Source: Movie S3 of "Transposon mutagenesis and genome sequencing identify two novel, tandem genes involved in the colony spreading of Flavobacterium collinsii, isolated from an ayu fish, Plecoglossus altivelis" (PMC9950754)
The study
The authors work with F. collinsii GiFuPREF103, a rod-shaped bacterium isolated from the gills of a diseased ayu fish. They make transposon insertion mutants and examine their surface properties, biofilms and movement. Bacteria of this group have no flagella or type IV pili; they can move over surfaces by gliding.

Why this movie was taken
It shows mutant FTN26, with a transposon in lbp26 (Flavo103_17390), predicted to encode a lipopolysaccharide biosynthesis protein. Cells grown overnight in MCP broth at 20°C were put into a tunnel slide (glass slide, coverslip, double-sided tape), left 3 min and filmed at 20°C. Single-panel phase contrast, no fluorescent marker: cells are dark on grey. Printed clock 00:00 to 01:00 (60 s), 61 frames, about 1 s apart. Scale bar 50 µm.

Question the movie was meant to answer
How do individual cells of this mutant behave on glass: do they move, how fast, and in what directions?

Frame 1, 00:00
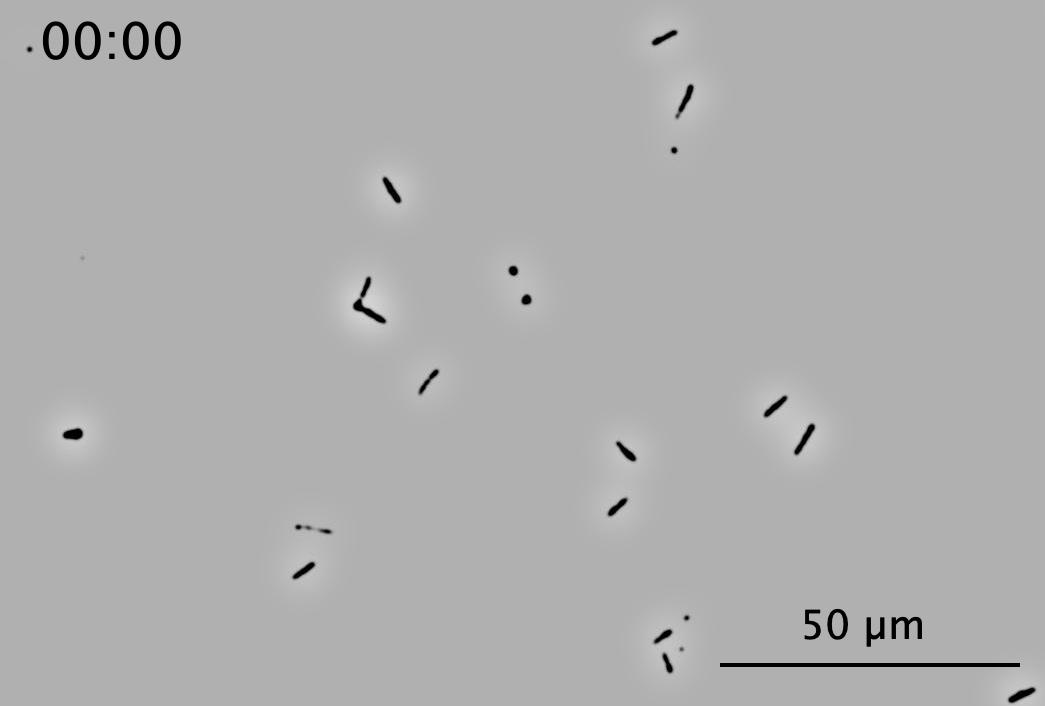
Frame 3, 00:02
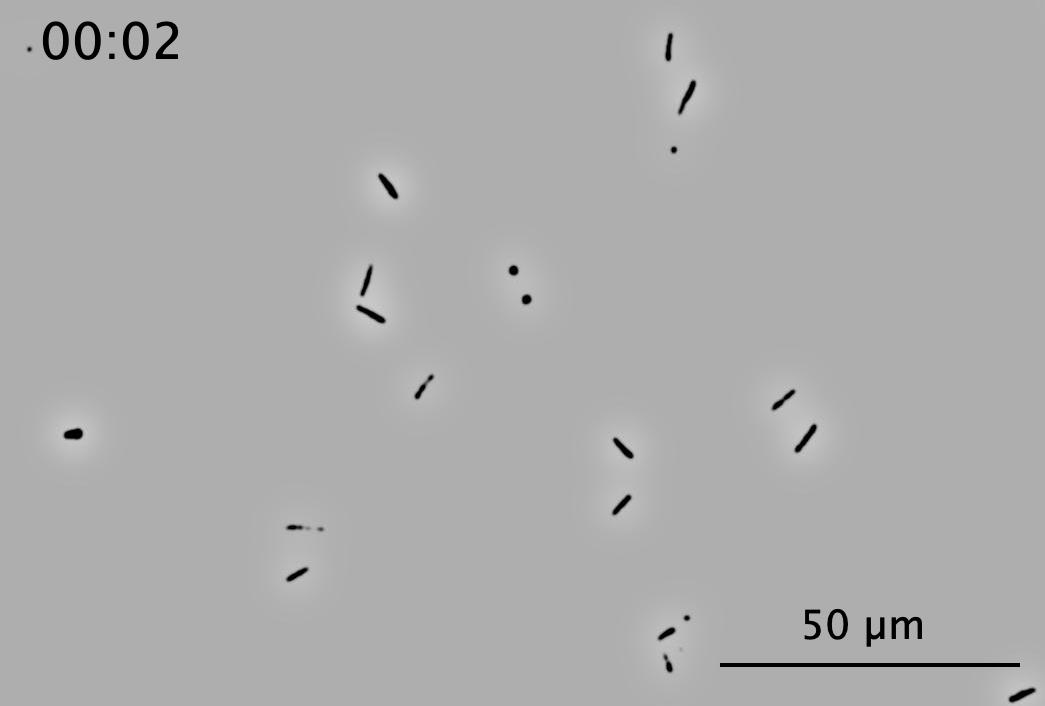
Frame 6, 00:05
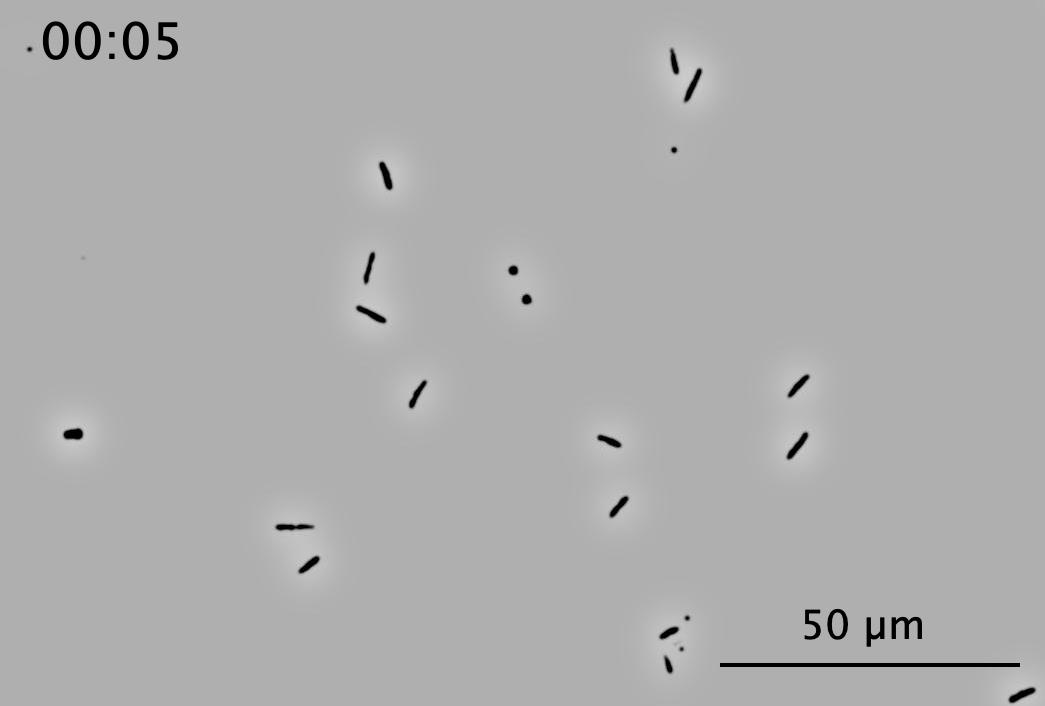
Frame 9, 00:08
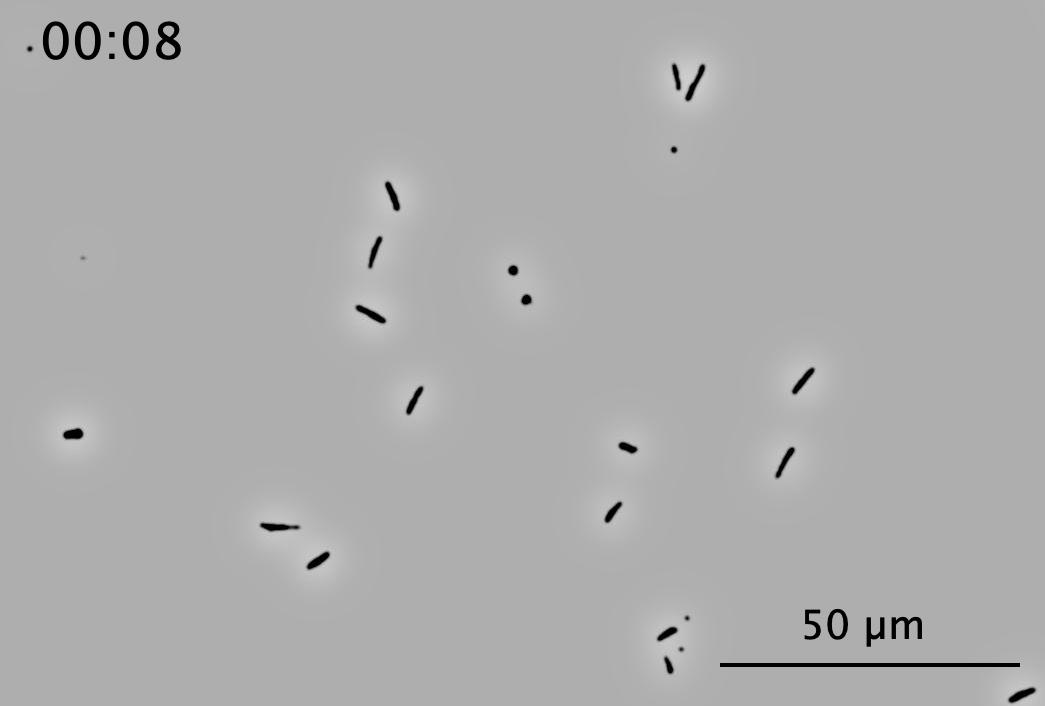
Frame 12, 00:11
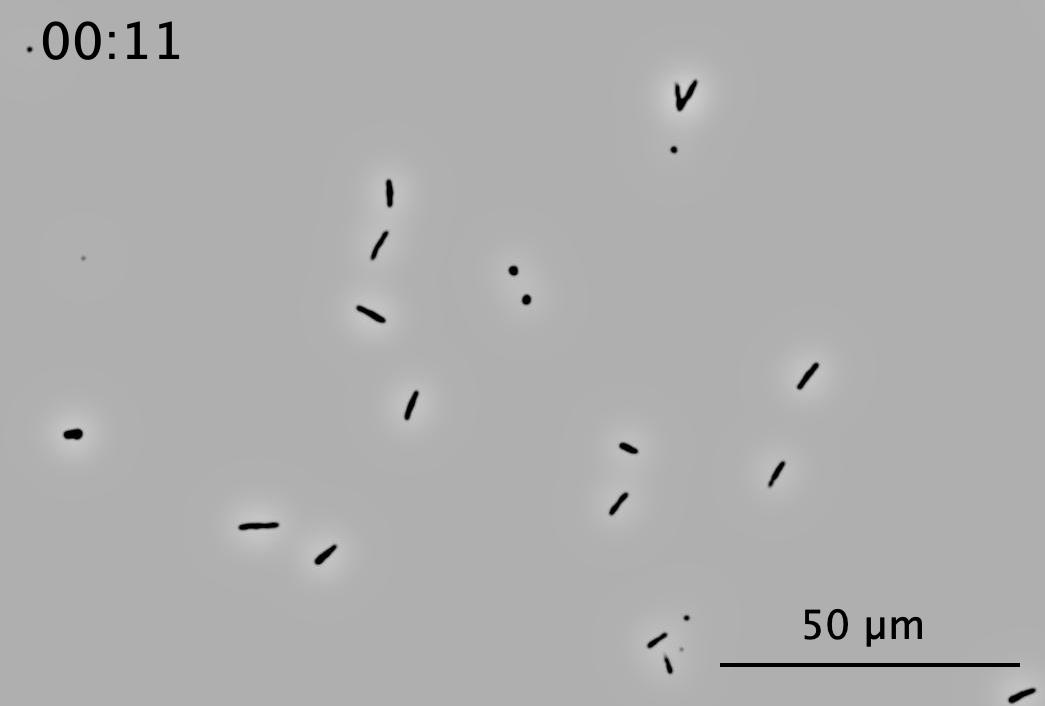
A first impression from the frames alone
Long gliding runs seem to curve mostly one way (to the cell's left, counterclockwise as displayed). Seen by eye in the ordered sheets: the far-right rod's heading steepens from roughly 45° toward vertical. The long rod bends from leftward to left-and-down. The side-by-side lower rod, the mid-left rod and the lower top rod all turn from down-left toward straight down or slightly past it. The topmost rod turns left while gliding right, then left again after its reversal. All are counterclockwise turns in the displayed image. Clear exceptions are the right-hand rod of the lower-left pair (clockwise at 00:13 to 00:21), the upper-left rod heading up after 00:30, and the mid-left rod at 00:18 to 00:23. Established knowledge: in F. johnsoniae, adhesins run on a handed, looping track, so a rolling cell pressed on glass could feel a sideways bias. Inference: this mutant may keep such a handed bias. The notes report individual turns but never compare their sign.

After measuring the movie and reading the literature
Leftward curving of gliding rods does not repeat
In this one movie 9 of 14 tracked cells or fragments turned slightly to their left while gliding and 1 to their right, but the bias weakens under other measures and is not found in the matching wild-type and second-mutant movies, so it is most likely an uneven sample of about a dozen cells.

F. johnsoniae carries its adhesins on a handed track and its gliding cells roll (PMC9870892). The first reader suggested that FTN26 cells of F. collinsii therefore curve mostly to their left.

The two decisive tests, more FTN26 fields and the opposite chamber wall, cannot be run on these files. The test that could be run, repetition in the matching movies, came out against the claim. Wild type is near zero (15 long runs left, 13 right, of 40) and FTN25 leans the other way (9 left, 15 right, of 35).

Within this movie the left excess can be seen and measured: 9 of 14 tracks turn left by more than 5 degrees and 1 turns right, with the same count after joining the pieces of the topmost rod (p=0.013). The mean is 0.78 degrees per µm (CI 0.25 to 1.28). Simulated rods show that the method recovers such a bend, stuck objects exclude stage rotation of that size, and no single cell carries it. Of four tracks leading with both poles, two turn left either way and two do not.

The excess is fragile. Adding slow steps gives p up to 0.12, the centroid path p=0.34, and 3 s lags p=0.27. Up-right runs hardly turn; down-left runs supply most of it. Two of the reader's best examples, the far-right rod and the long rod, have their longest runs at -1 and -5 degrees. The pattern was chosen from this movie and tested on it. An uneven sample is the likeliest reading (about 0.65); a real FTN26 bias remains possible, and flow is not excluded.

The handed-track cause is untested: nothing labels the track here. I looked for its simplest trace, sideways slip of travel off the body axis. Wild type slips left in 20 of 24 tracks and FTN25 in 27 of 47, about one degree; simulated rods without slip read zero. In this movie the slip is weakly rightward (9 of 13) but changes sign within the minute, and slip does not go with turning. I keep it as a side lead for those two movies only, chosen after seeing the data; within-cell reversals do not settle it and a bent cell shape could contribute.

The source paper shows these tracks in Figure 3A and, in the passages read, reports speed and inversions, not handedness; the supplement text has no glass-gliding figure. The nearest opened paper shows axial rotation in a relative, not curved paths. The curving claim should not be carried further without more fields.

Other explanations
1. A real left bias in FTN26 (about 0.17). For: points against chance above. Against: one field; difference from wild type p=0.065 or 0.09, from FTN25 p=0.043 or 0.051.
2. A left bias of the species (about 0.05). For: wild type weakly positive. Against: FTN25 long runs lean right.
3. Flow or a preferred direction in the chamber (about 0.1). For: bias concentrated in down-left headings. Against: constant still +0.83 (CI 0.20 to 1.60) after heading terms. Not excluded.
4. Stage rotation, drift or axis-fit error (under 0.03): stuck objects and simulated rods speak against it.
5. Rolling pushing cells sideways: tested as slip of the travel direction off the body axis. In S1 it is leftward, 0.022 µm/µm, 20 of 24 tracks (p=0.005); in S2 0.017, 27 of 47 tracks only (p=0.0015 by size; 28 of 43 at tighter alignment). In this movie it is -0.0115, 9 of 13 tracks right, p=0.19 (0.034 with end-to-end axis), but changes sign between thirds (-0.036, +0.014, -0.014) and p=0.22 with pieces joined. Slip and turning are unrelated across tracks (r=-0.21, 0.00, 0.07). So it does not explain the curving.

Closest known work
Nearest: PMC9870892 (opened, passages): gliding F. johnsoniae cells rotate counterclockwise about their axis seen from the rear, one turn per 6.1 µm. Same: handed gliding of a relative in a tunnel slide. Different: the passages read give no signed turning or sideways slip.
PMC12239597 (opened, passages): T9SS rotation bias and glass trajectories in F. johnsoniae; no turn sign in passages read.
PMC12956854 (opened, passages): filamentous cyanobacteria bend right when gliding onto a dry surface, explained by axial rotation; a different organism and setting.
PMC13104615 (opened, passages): review; Flavobacterium moves like a screw, adhesins on a right-handed spiral. PMC5018149, which it cites, could not be opened.
Searches for handed single-cell paths or vortices in Flavobacterium returned none; a vortex paper that I recall was not returned and stays an unchecked lead.
Left as new: nothing established for curving; a leftward slip of about 1 degree in S1 and S2 is an unpublished lead as far as these searches go.

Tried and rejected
Stage rotation and drift; axis-fit bias; one-cell leverage; pure alignment field; slip as cause of turning; repeat in S1 and S2. My first reading, that FTN26 slips the opposite way (permutation p 0.0005 and 0.00125 against S1 and S2), is narrowed: the sign is unstable within this movie. The leftward slip in S1 and S2 holds in every third and heading quadrant and on leaving out any track, but only 2 of 5 (S1) and 3 of 8 (S2) tracks led by both poles slip clearly left with both, so a bent cell shape is not excluded. Not possible: opposite wall, mirror check, further FTN26 fields.

